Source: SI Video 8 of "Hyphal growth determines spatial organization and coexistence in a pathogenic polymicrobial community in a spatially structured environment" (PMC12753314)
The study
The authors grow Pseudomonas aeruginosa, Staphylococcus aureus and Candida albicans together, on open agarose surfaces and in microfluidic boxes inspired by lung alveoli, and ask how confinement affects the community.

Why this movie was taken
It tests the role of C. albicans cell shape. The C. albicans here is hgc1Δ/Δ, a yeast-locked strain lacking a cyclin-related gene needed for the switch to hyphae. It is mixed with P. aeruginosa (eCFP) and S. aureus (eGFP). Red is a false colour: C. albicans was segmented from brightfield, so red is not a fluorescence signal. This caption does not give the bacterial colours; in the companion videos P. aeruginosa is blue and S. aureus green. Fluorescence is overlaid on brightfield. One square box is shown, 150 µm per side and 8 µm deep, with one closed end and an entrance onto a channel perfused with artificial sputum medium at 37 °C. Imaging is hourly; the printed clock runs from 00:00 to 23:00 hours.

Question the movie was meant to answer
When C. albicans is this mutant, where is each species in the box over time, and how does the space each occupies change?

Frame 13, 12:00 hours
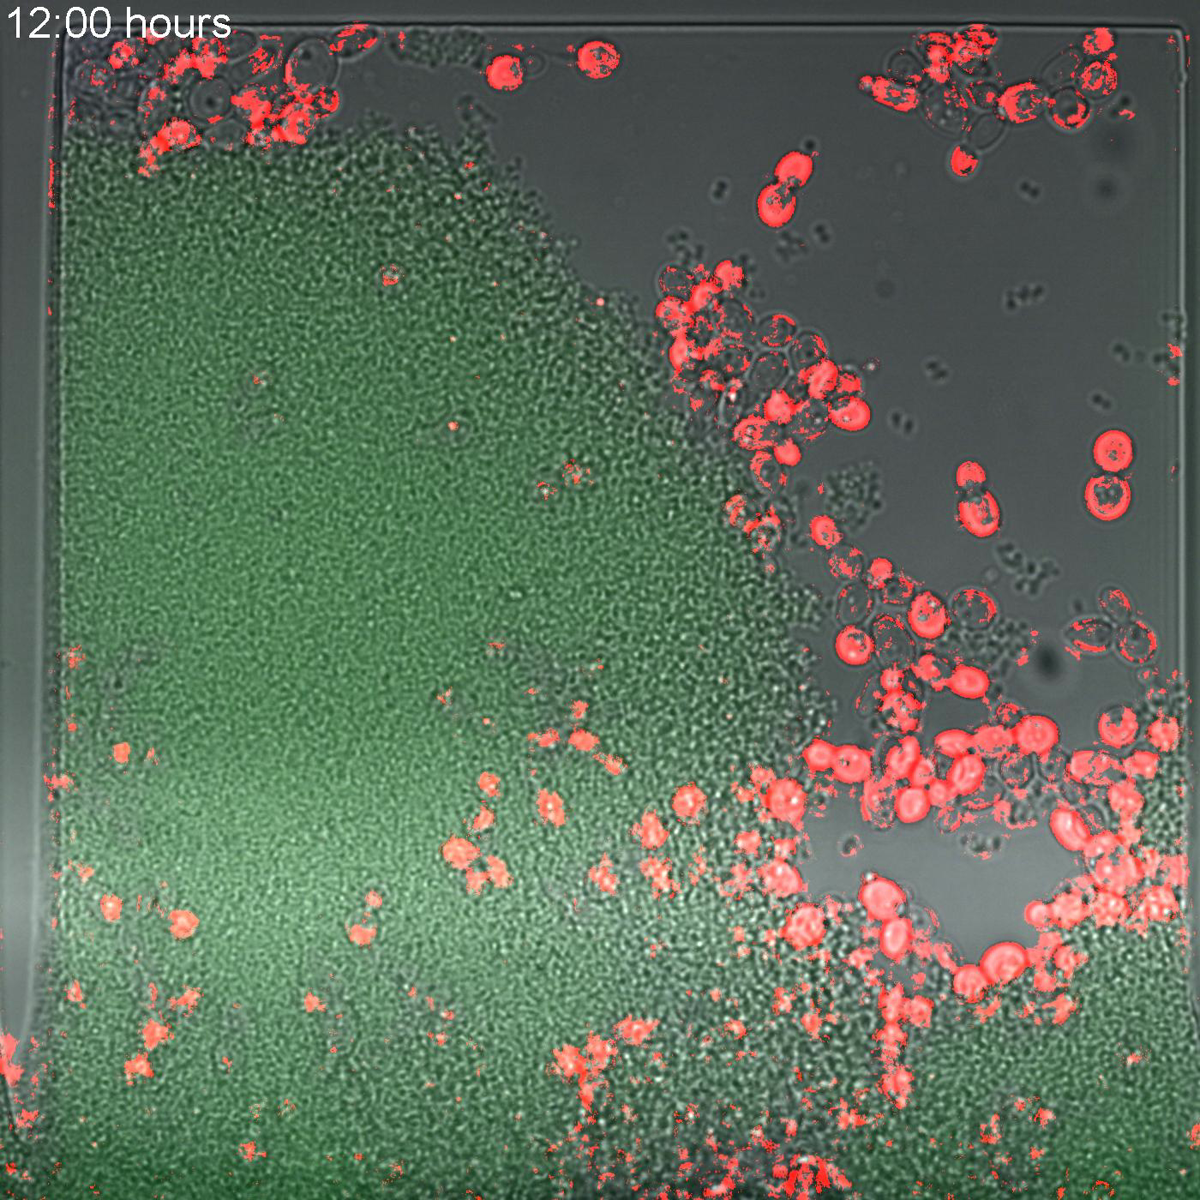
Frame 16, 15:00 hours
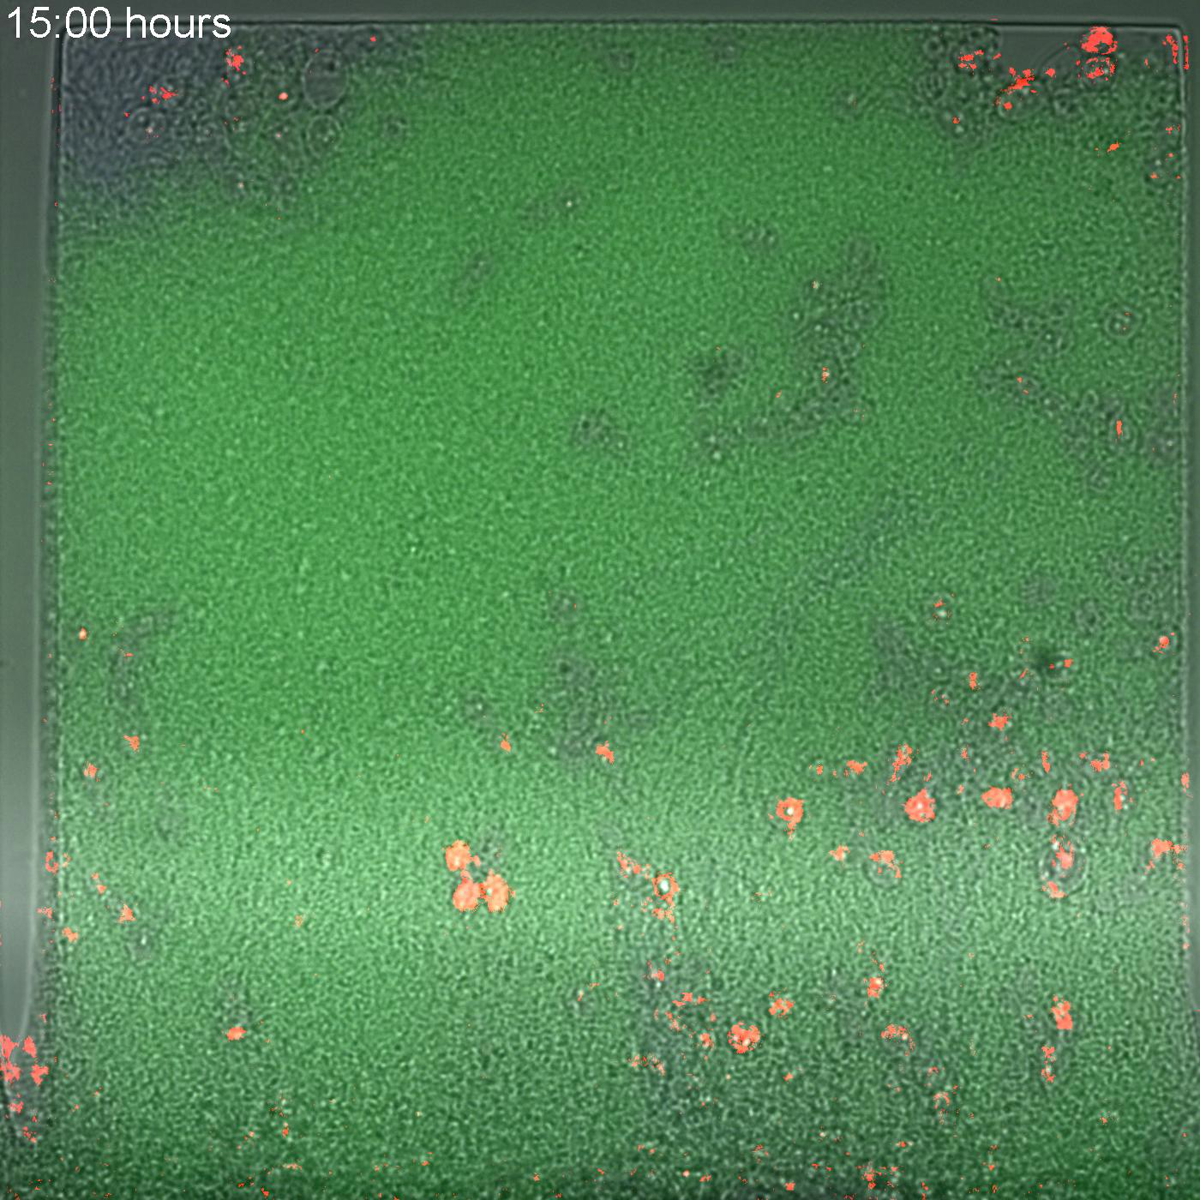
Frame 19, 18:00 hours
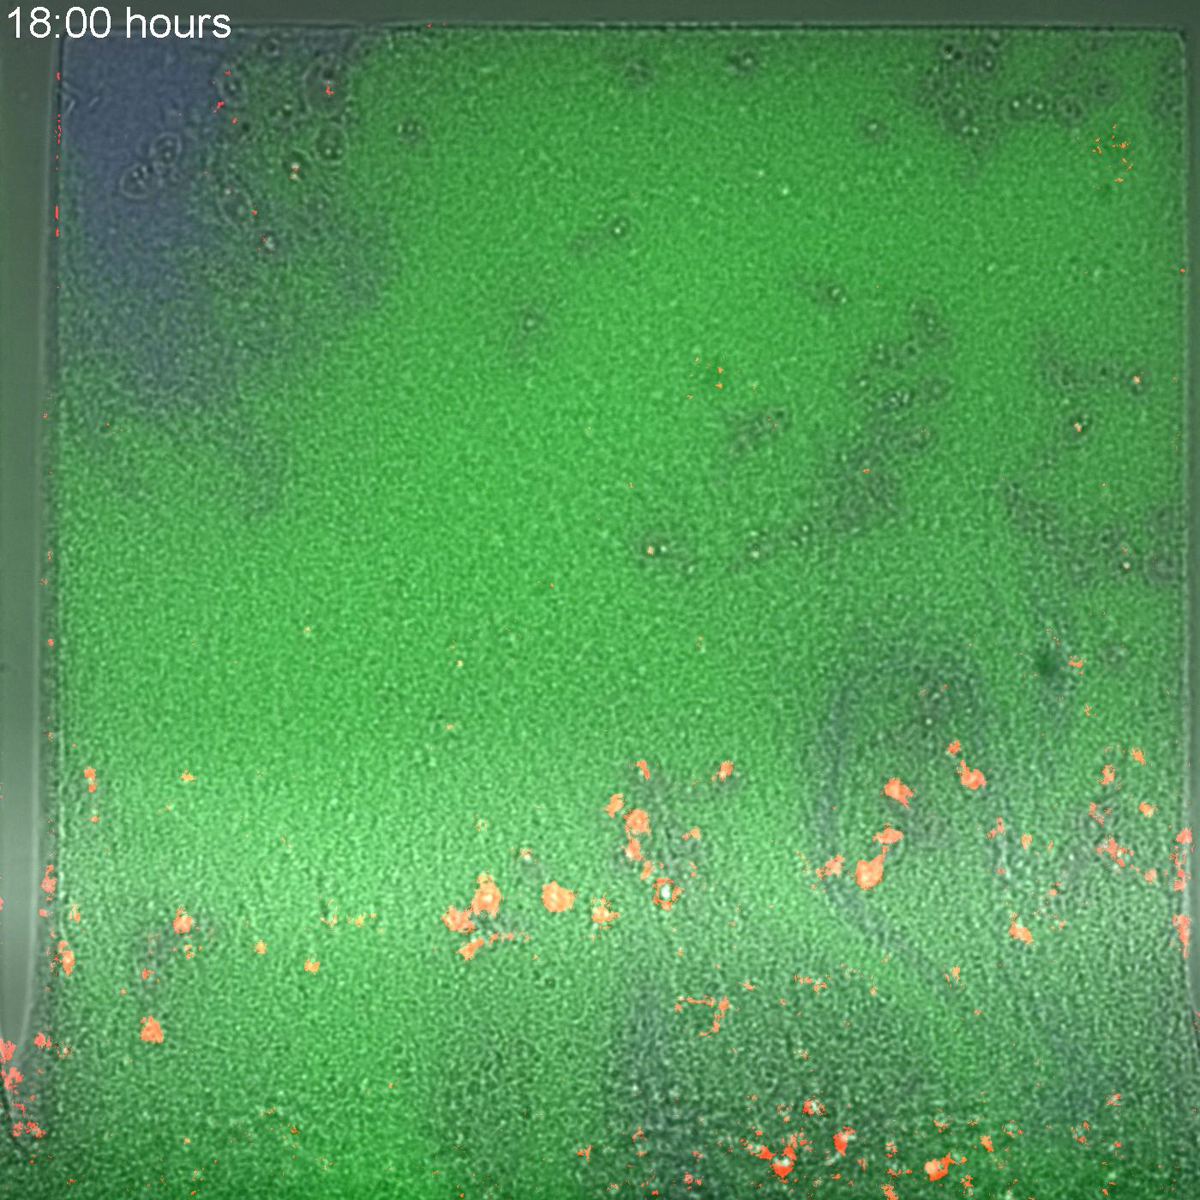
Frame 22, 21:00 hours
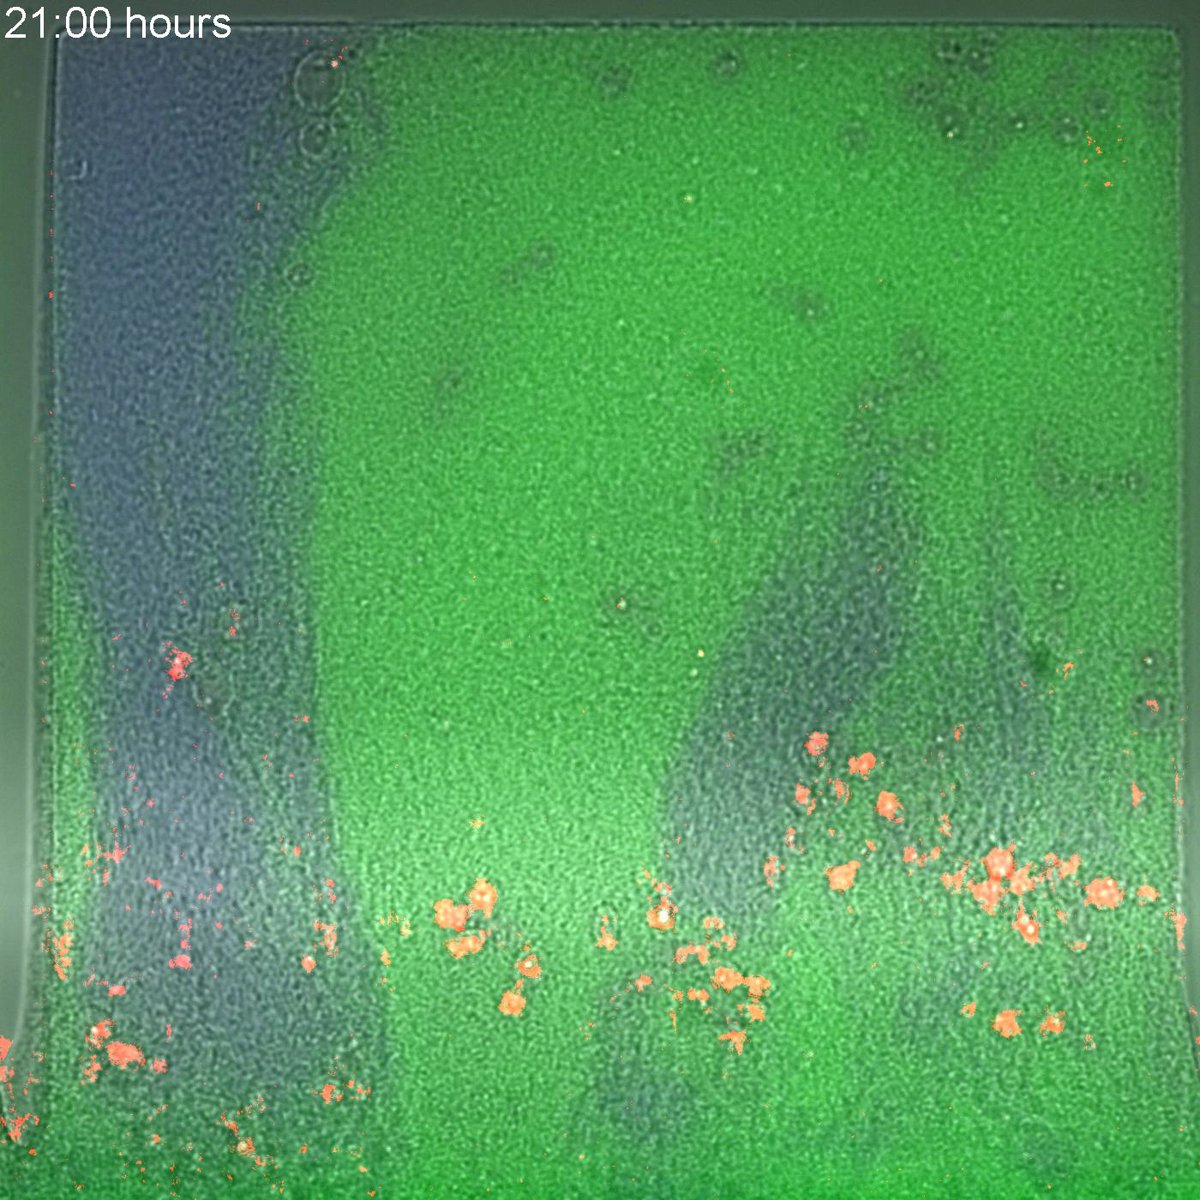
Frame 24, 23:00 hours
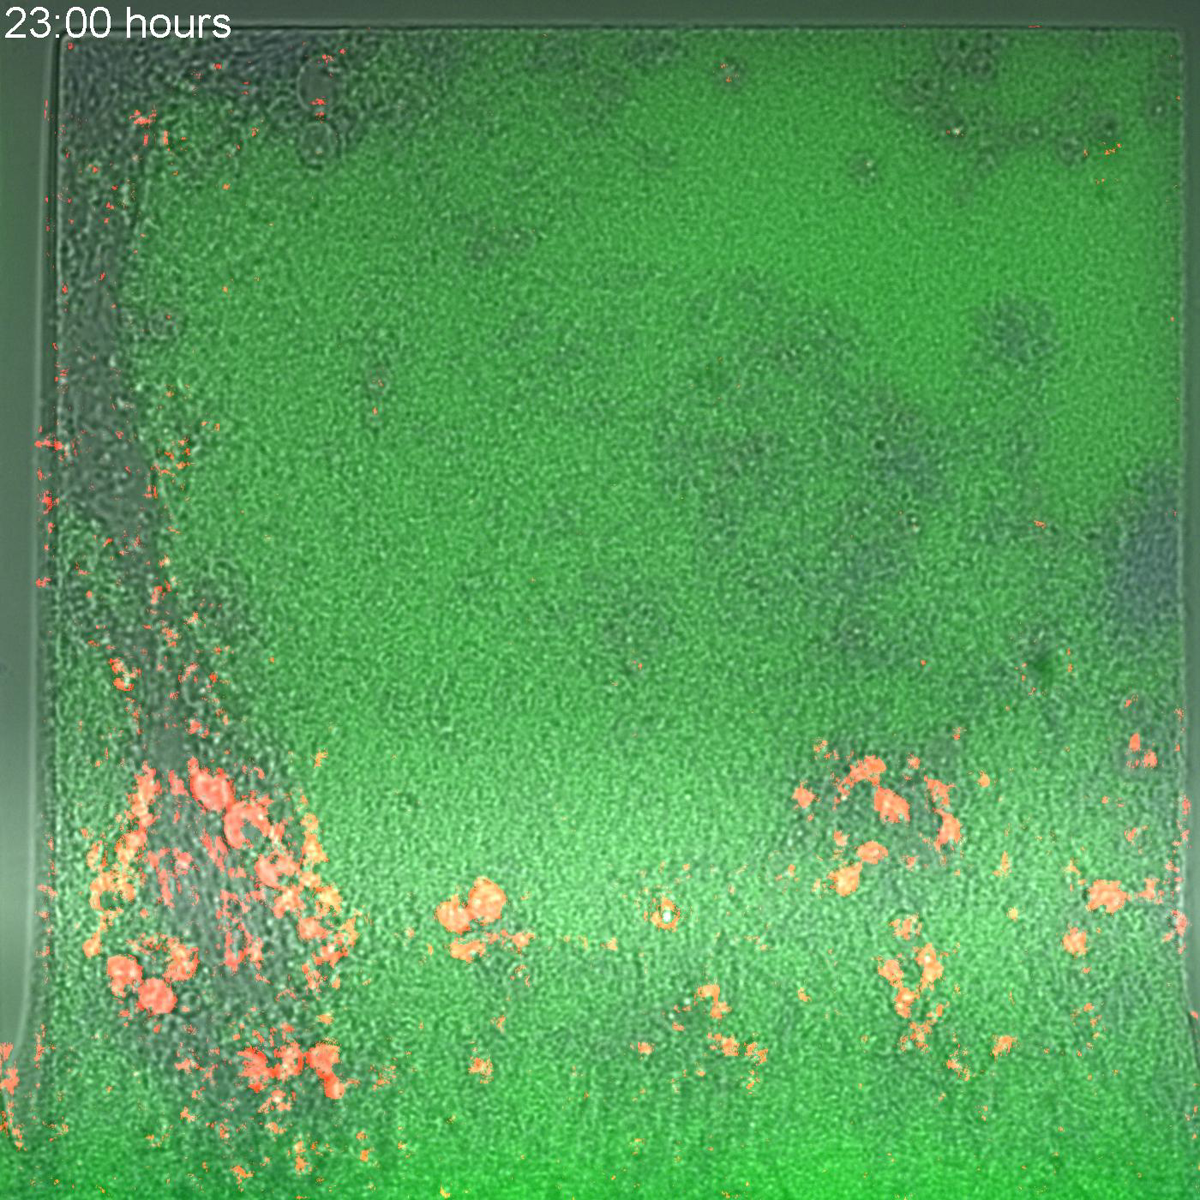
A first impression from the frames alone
P. aeruginosa cuts a plug-like channel through a slower S. aureus pack. Frames: the eCFP patch creeps until 18:00, then spans nearly the whole box at 19:00. A yeast pair moves the same way while yeast in the adjacent S. aureus hardly move, the lane edges are sharp, and a strip of S. aureus remains between lane and wall. Inference: the cocci may behave as a yield-stress pack that resists until pressure from closed-end growth passes a threshold, then fails along a shear band that becomes the outlet for a more fluid rod population. Sliding between coccal margins rather than against the wall fits failure inside the pack. This is a mechanical way for a minority at the dead end to gain space without visible killing.

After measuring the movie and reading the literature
Pseudomonas streams out past slow-moving Staphylococcus
In two dead-end micro-boxes filled with two kinds of bacteria, small patches of rod-shaped Pseudomonas at the closed end stretched within hours into lanes towards the mouth, and in the box followed most closely parts of the round Staphylococcus pack hardly moved; what drives the flow was not tested.

The lane is real; its cause is untested. No growth rate, depth-resolved or cross-lane velocity measurement is possible from hourly overlays.

In the box with yeast-locked C. albicans, a P. aeruginosa patch lingers in a closed-end corner, its tip 196-228 px from the closed wall at 15-17 h. It reaches 375 px at 18 h and 1061 px at 19 h, nearly the whole box, then hardly widens. S. aureus borders both sides near the mouth.

Yeast serve as tracers. All 3 hand-matched lane tracks move towards the mouth, by 23-36 µm per hour near the closed end and 46-61 µm farther out. Stretching, not a rigid plug, fits this. Two of 2 yeast landmarks in the pack stay within 3 px. Texture of the middle of the pack is fixed at 19-20 h in 22/27 and 19/27 patches away from the mouth, against 0/27 and 5/27 in the lane; pairs of frames five hours apart starting at 14-16 h match in only 0-7 of 144, so fixed dirt is not the reason.

Other counts go against a neat picture. Pack directly beside the lane is fixed in only 2/27 and 7/27 patches, and near the mouth there is no contrast. Some lane patches look fixed (12/27 at 21 h) although yeast passed, so texture reports one layer of an 8 µm deep box. A sharp slip zone at the lane edge is therefore not supported.

SI Video 3, P. aeruginosa and S. aureus alone, repeats the form: 2 of 2 closed-end patches stretch into fingers over hours, without one sudden step. Yeast is thus not needed. Three other boxes did not show it, one per condition.

I favour growth-driven drainage past a slowing pack, about 0.5. The lane area rises 2.7-fold in one hour, above the average P. aeruginosa rate of about 0.3 per hour, so layering or a pull at the mouth may help. The authors warn that channel biofilm peels off after 18-20 h and removes box contents, which probably explains the change at 22:00.

The paper pictures lanes in Fig. 4A and SI Figs 19-20 and, in the text I read, does not describe them; its panels of this box stop at 18 h. Growth-made lanes and dead-end advantage are known, and the nearest fingering theory needs the opposite mobility order. What is left is a new case in two boxes.

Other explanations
1. Yield-stress failure along a shear band (first reader), about 0.12. For: the jump (0.15, 0.50, 1.04 per h); a moving lane with a still mid-pack. Against: 2 of 2 SI Video 3 fingers lengthen over hours, 0.36, 0.49, 0.78, 0.71, 0.50 and 0.04, 0.30, 0.56, 0.76, 0.83 per h; passenger speed varies along the lane; pack next to the lane is not still, which gives no support to a sharp slip zone at its edge. No stress measured.

2. Pull or opening at the mouth by channel biofilm, about 0.25. For: SI Fig. 3 shows boxes emptied from 18 h on and the authors stop at 20 h; the lane opens at 18-19 h; the flow is faster than average growth. Against: mid-pack and 2 yeast landmarks stay still; SI Video 3 fingers lengthen from about 15 h. Likely, not proven, cause of the 22:00 change.

3. Rods spreading by motility in a gap or layer, about 0.08. For: layering is suggested by a check. Against: yeast is carried along; no gap seen before 18 h.

4. Killing of S. aureus along the lane, under 0.05: would not carry yeast.

5. Entry from the channel, under 0.05: blue is purest at the closed end.

6. Drift or display artefact, under 0.02.

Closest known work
Nearest: PMC13674858 (opened at passages), simulated rods and coccus-like cells in channels open at both ends. Same: growth-driven lanes towards openings, rod against coccus. Differs: both grow, cocci invade rods, no stalled pack; a rod lane in cocci is not its expected outcome.

PMC13687236 (opened at passages): theory of fingering between growing and non-growing cells. Differs: tumour model, no outlet, and it needs the growing side to be the LESS mobile, opposite to what is inferred here.

PMC10718426 (opened at passages): reviews that with one exit, founders at the closed end persist; covers the dead-end advantage.

PMC12753314 (source, opened): pictures lanes, undescribed.

Left as new: the time course of a wild-type P. aeruginosa lane through S. aureus from a dead end, in 2 boxes, with yeast tracers in one.

From memory only, unchecked: streaming instability in growing bacterial traps (Mather and colleagues, 2010); self-driven jamming of yeast. Searches 34 and 39 did not return them.

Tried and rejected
- Velocimetry in the lane equals its flipped-template null at hourly spacing: no velocity profile across the lane.
- My first reading, moving lane beside a still pack, was narrowed by a check: still in mid-pack, not shown beside the lane, no contrast near the mouth.
- SI Video 3 pack stillness was measured once (0.02-0.12 rising to 0.40) but without the fixed-pattern or matched-row controls, so it is not used as a count.
- Phase-correlation drift failed in some frames; template matching used instead.
- Threshold 0.75 and SI Video 3 at 13 h leak into other regions; at 0.65 its two fingers merge.
- Green plateau at 101-103 from 18 to 21 h is display-scaled, not proof of growth arrest.
- Lane area changes only 0.05-0.06 per h after 19 h, so the open lane hardly widens.

